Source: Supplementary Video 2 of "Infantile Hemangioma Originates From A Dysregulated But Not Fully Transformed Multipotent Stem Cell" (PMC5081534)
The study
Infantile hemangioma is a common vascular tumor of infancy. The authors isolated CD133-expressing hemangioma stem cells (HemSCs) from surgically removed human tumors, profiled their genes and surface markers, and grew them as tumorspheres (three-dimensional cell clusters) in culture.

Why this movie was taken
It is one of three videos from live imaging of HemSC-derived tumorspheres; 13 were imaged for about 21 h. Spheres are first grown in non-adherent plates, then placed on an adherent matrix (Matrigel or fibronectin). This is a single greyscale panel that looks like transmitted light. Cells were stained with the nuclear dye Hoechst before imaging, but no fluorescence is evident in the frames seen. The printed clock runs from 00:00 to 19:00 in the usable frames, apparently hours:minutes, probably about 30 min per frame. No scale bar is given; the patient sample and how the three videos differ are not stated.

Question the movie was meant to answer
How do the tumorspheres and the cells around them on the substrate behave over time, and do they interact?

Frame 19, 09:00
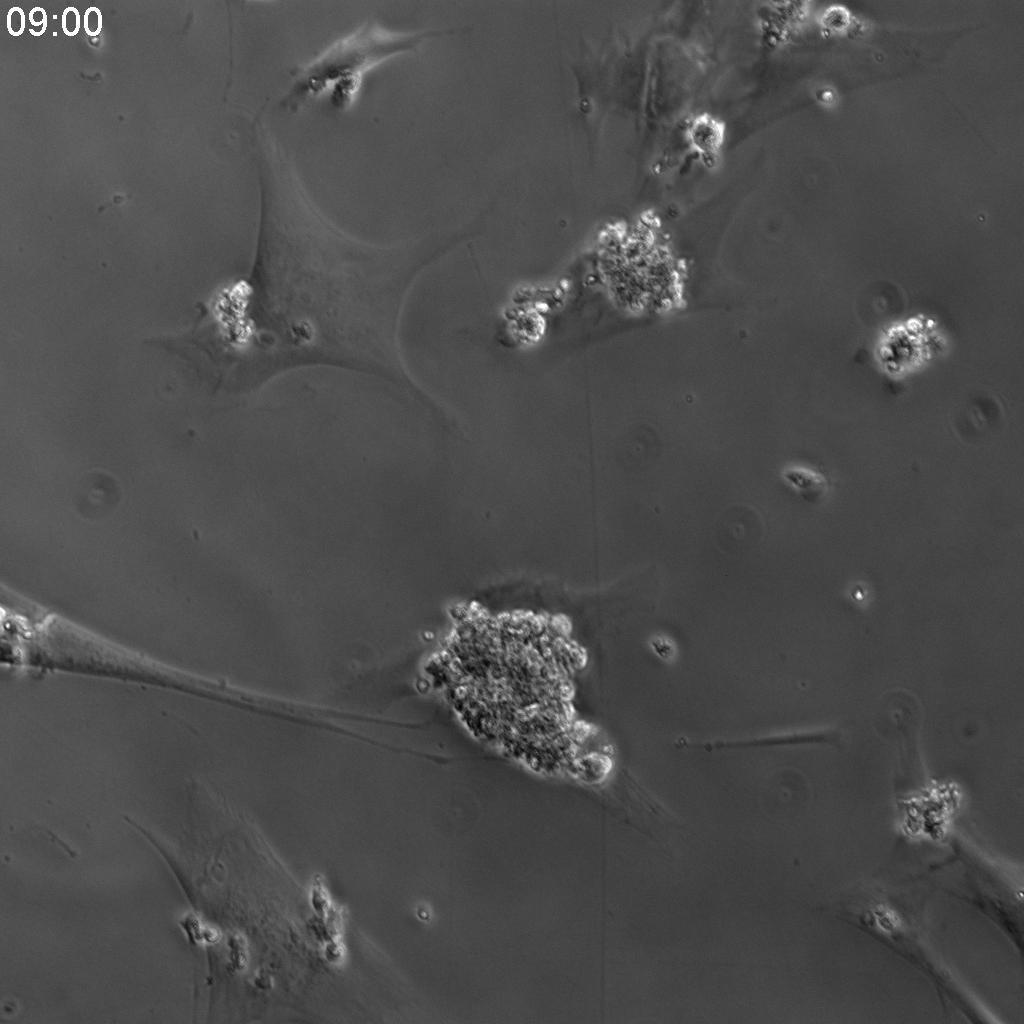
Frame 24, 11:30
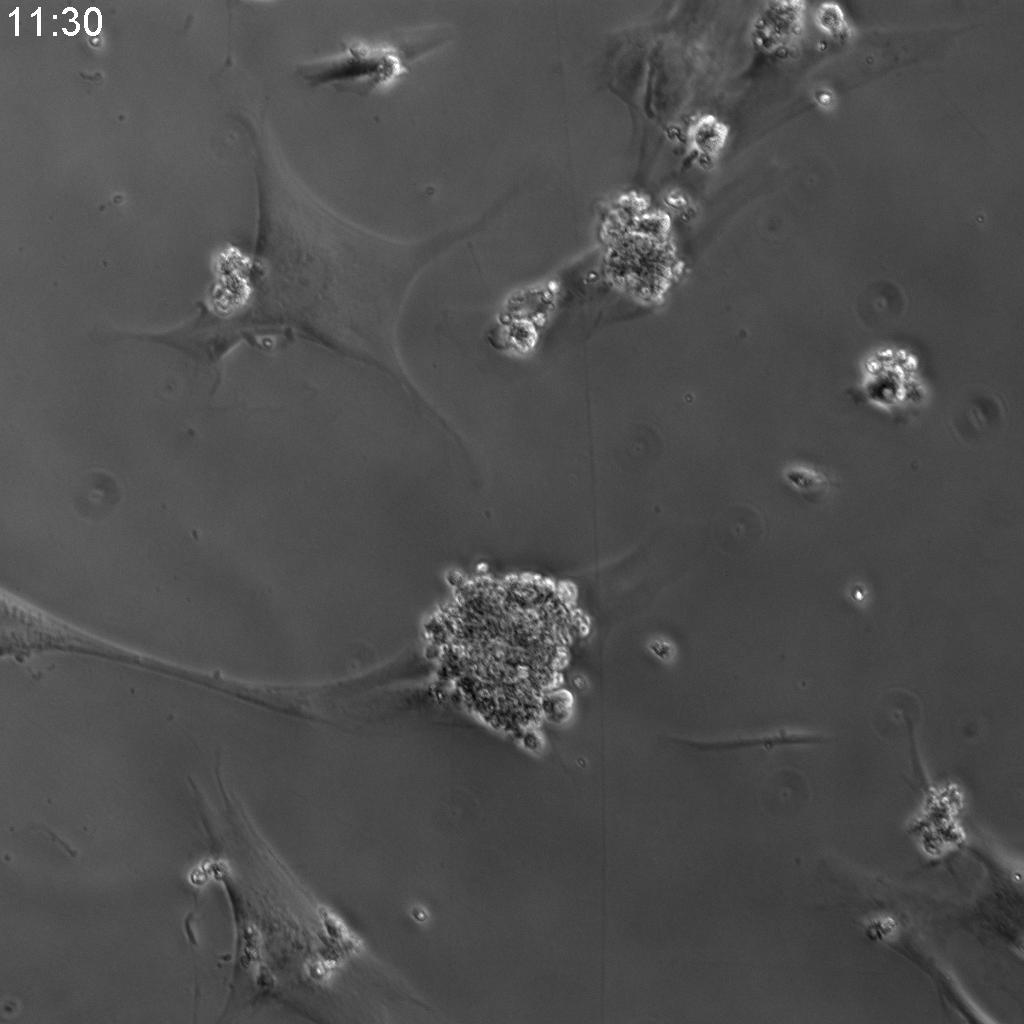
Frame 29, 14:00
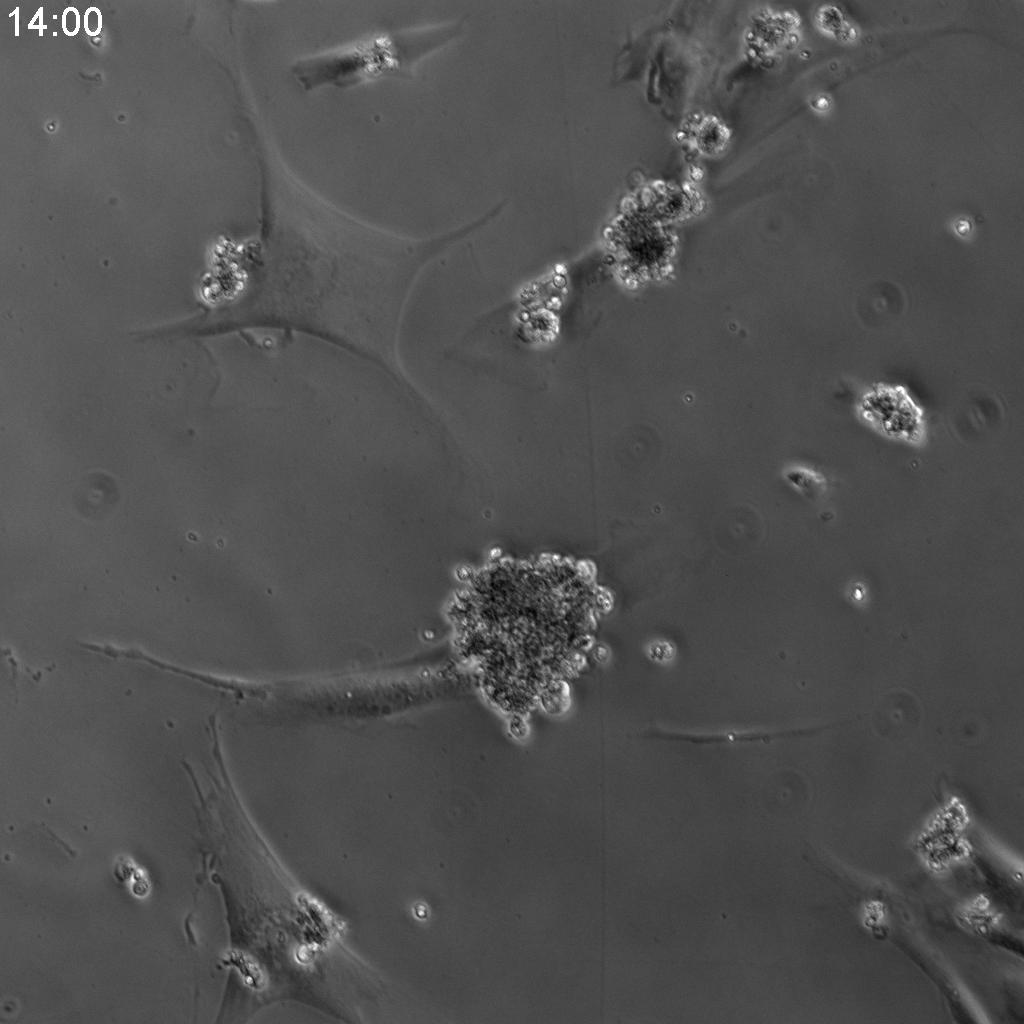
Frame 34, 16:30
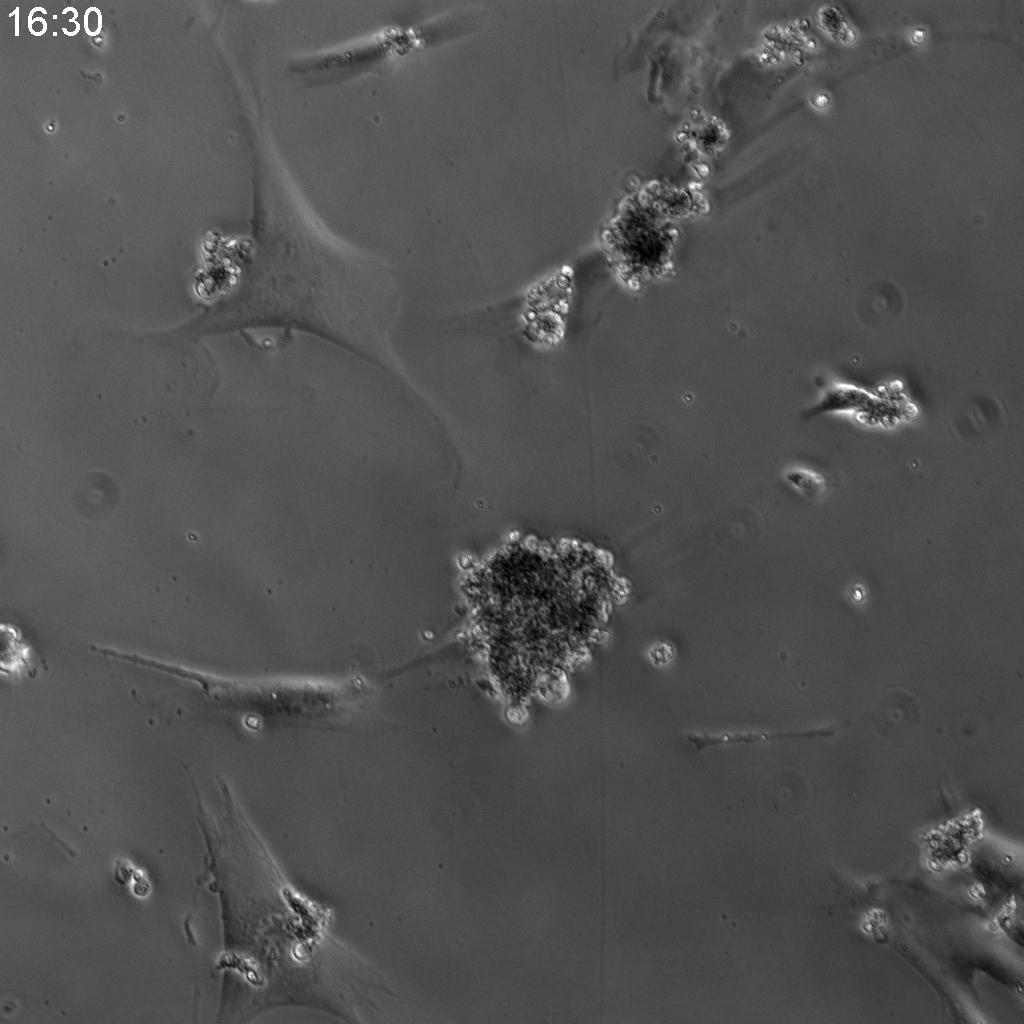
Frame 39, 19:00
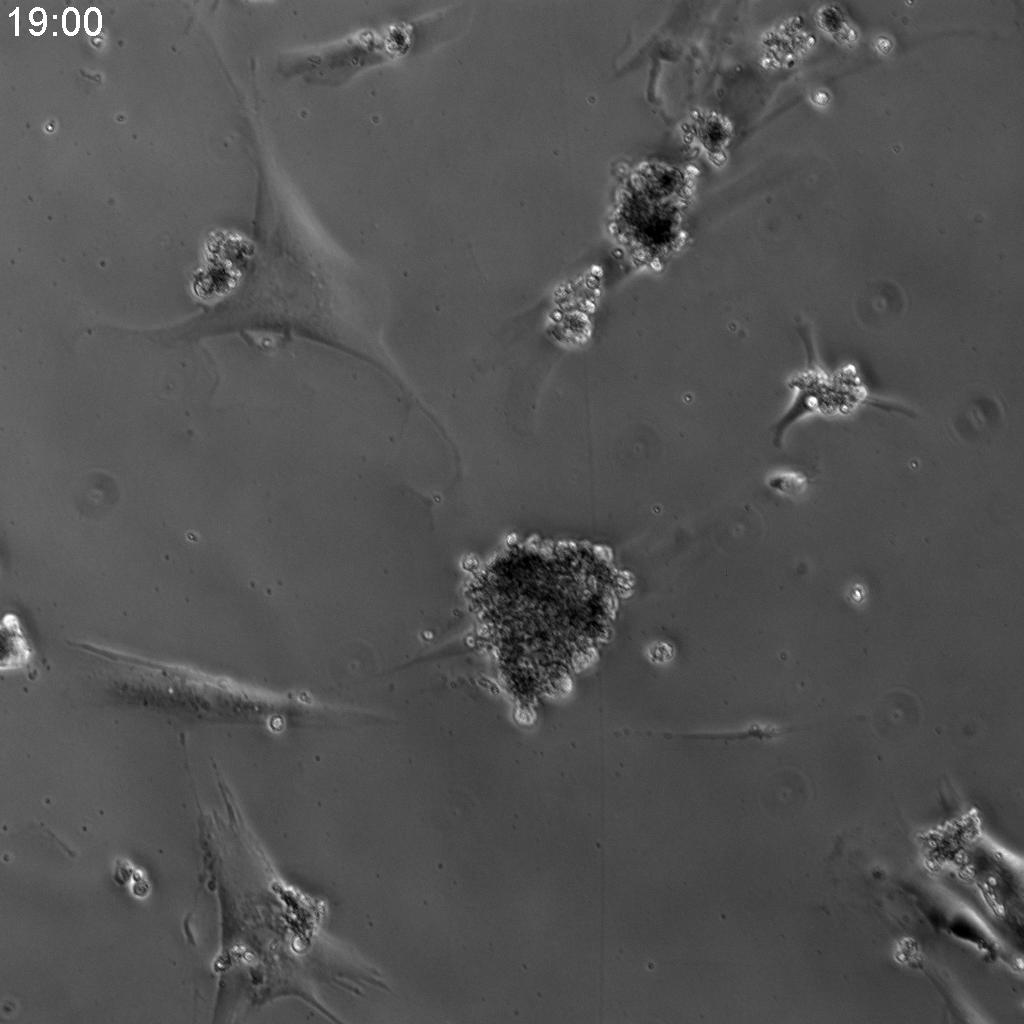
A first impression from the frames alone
A thick spread cell appears from beneath or within the sphere and leaves it. Frames: dark, thick cytoplasm appears at the flank from about 11:00. It becomes a long granular cell bordering the sphere by 13:00, separates by 16:30 and lies clearly outside at 17:00-19:00. The sphere stays whole and a separate tapered process remains on its flank. Inference: this could be a sphere cell undergoing a rounded-to-mesenchymal change and leaving, which would make the sphere a source of migratory cells. It could equally be a substrate cell passing underneath.

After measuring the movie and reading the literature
Cell leaving the sphere had probably crawled underneath
In the one case seen, a long flat cell that seems to be born from a clump of hemangioma cells is more likely a cell already crawling on the dish that went under the clump hours earlier and came out on the other side, although it was not followed by a label while hidden.

The test that would settle this, following a nucleus through the hours hidden under the sphere, cannot be run: no fluorescence channel is supplied. What follows is one event in one movie, argued from position and timing.

The central sphere appears to give birth to a long migratory cell. The appearance is real. From about 11:00 dark, granular cytoplasm shows at the lower-left flank; by 13:00 it is a long cell still touching the sphere, and by 16:30 it is free and moving left at 17-20 pixels per frame. Focus, drift or splicing does not explain it. The sphere stays whole, though losing one cell would not show in its area.

The first reader started at frame 23. Going back to frame 1, a thick spread cell is already on the substrate at the lower right. It contracts toward the sphere, reaches it at 04:30-05:30, and its body goes out of sight under it between about 06:00 and 07:30. Its tail is drawn in after it, is a small tip by 10:30 and is gone by 12:00. As the last of the tail disappears on the right, the thick body appears on the left. A kymograph shows an entering band and a leaving band with a hidden gap. Bright bodies that rode on the incoming cell end up on the sphere's rim.

So the one exit is preceded by one entry, and a substrate cell crawling beneath is the most economical reading, at about 62%. The speeds do not prove it. The incoming body creeps at about 6 pixels per frame, and a steady continuation would not reach the left side in time; the cell would have to speed up. Other flattened cytoplasm surrounds the sphere's base, so a swap with a cell already beneath is a serious rival. A sphere cell changing shape and leaving is not excluded, but no rounded-to-spread stage is seen. One small cluster nearby does put out processes in place, without a cell leaving.

The paper cites Videos 1-3 as showing de novo formation of pericyte-like derivatives and dynamic interaction with spheres. Its figures for the experiment are stills. This exit alone should not be taken as de novo formation. That does not disprove the paper's claim: cells spread at time zero may have come from spheres earlier. Neither other movie showed an equivalent exit, or a clear complete under-passage.

Mesenchymal cells moving into spheroids are known (PMC2527820). What remains is one ordinary event and a caution.

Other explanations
1. Swap, about 23%: the incoming cell stayed under the sphere (perhaps as the remaining left taper and upper-right fan) and another flattened cell already beneath came out. For: left fan from about frame 12, upper ruffle frames 13-21, upper-right fan to the end; the mismatched speeds. Against: needs two coincident events.
2. Sphere cell spreads and leaves (first reader's idea), about 10%. For: first seen against the flank; not excluded by any label. Against: the emerging body is already thick, long and polarised when first visible, and a spread cell is known to have gone under. A small cluster at the right does put out processes in place (frames 26-39), 1 of 1, with no cell leaving, so spreading from clusters can happen here.
3. Part of the long left cell left behind or pulled back, about 4%. For: its forked end overlaps the flank in frames 13-24 and a residual strand joins the emerging cell. Against: its body leaves the field to the left while the dark body comes from the sphere side.
4. Focus or illumination artefact, about 1%. Against: local, moving, sharply bordered.

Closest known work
Nearest opened besides the source: PMC2527820 (passages): labelled mesenchymal stem cells migrate into tumour-cell spheroids within hours by time-lapse. Same: mesenchymal cells move to and into a sphere. Different: two colours, gel, no exit on the far side. PMC5081534 (source, opened): claims spread derivatives arise de novo from the spheres and interact with them; no cell tracked, under-passage not considered in the parts read. PMC10690954 (opened, passages): spheres put on adherent plates spread outward, mesenchymal lines more; same assay type, bulk area and not single cells. PMC11942067 and PMC3259074 seen in search results only, not opened. Left as new: only the single apparent under-passage in this movie, and the caution it gives about reading that exit as de novo formation. Searches match titles and abstracts only, so absence is weak evidence.

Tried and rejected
Against or neutral to my reading: the constant-speed link between entry and exit was not confirmed, so my earlier statement that the hidden interval fits steady crawling is withdrawn. The automatic incoming-body fit (19.2 px/frame) is invalid because it jumps between different dark patches (x=694 at frame 5, 603 at frame 6); only frames 6-12 are used. A body-width comparison failed from halo and sphere contamination, so likeness of the two cells is by eye, and its shading is partly optical. Sphere area is too coarse to show loss of a cell, and its jump at frame 12 is merging with the incoming cell. A first kymograph used a misplaced path (corrected). Tail tracking after frame 20 and the left front before frame 24 lock on to other objects and are not used. No positive control for a complete under-passage was found in the other movies.

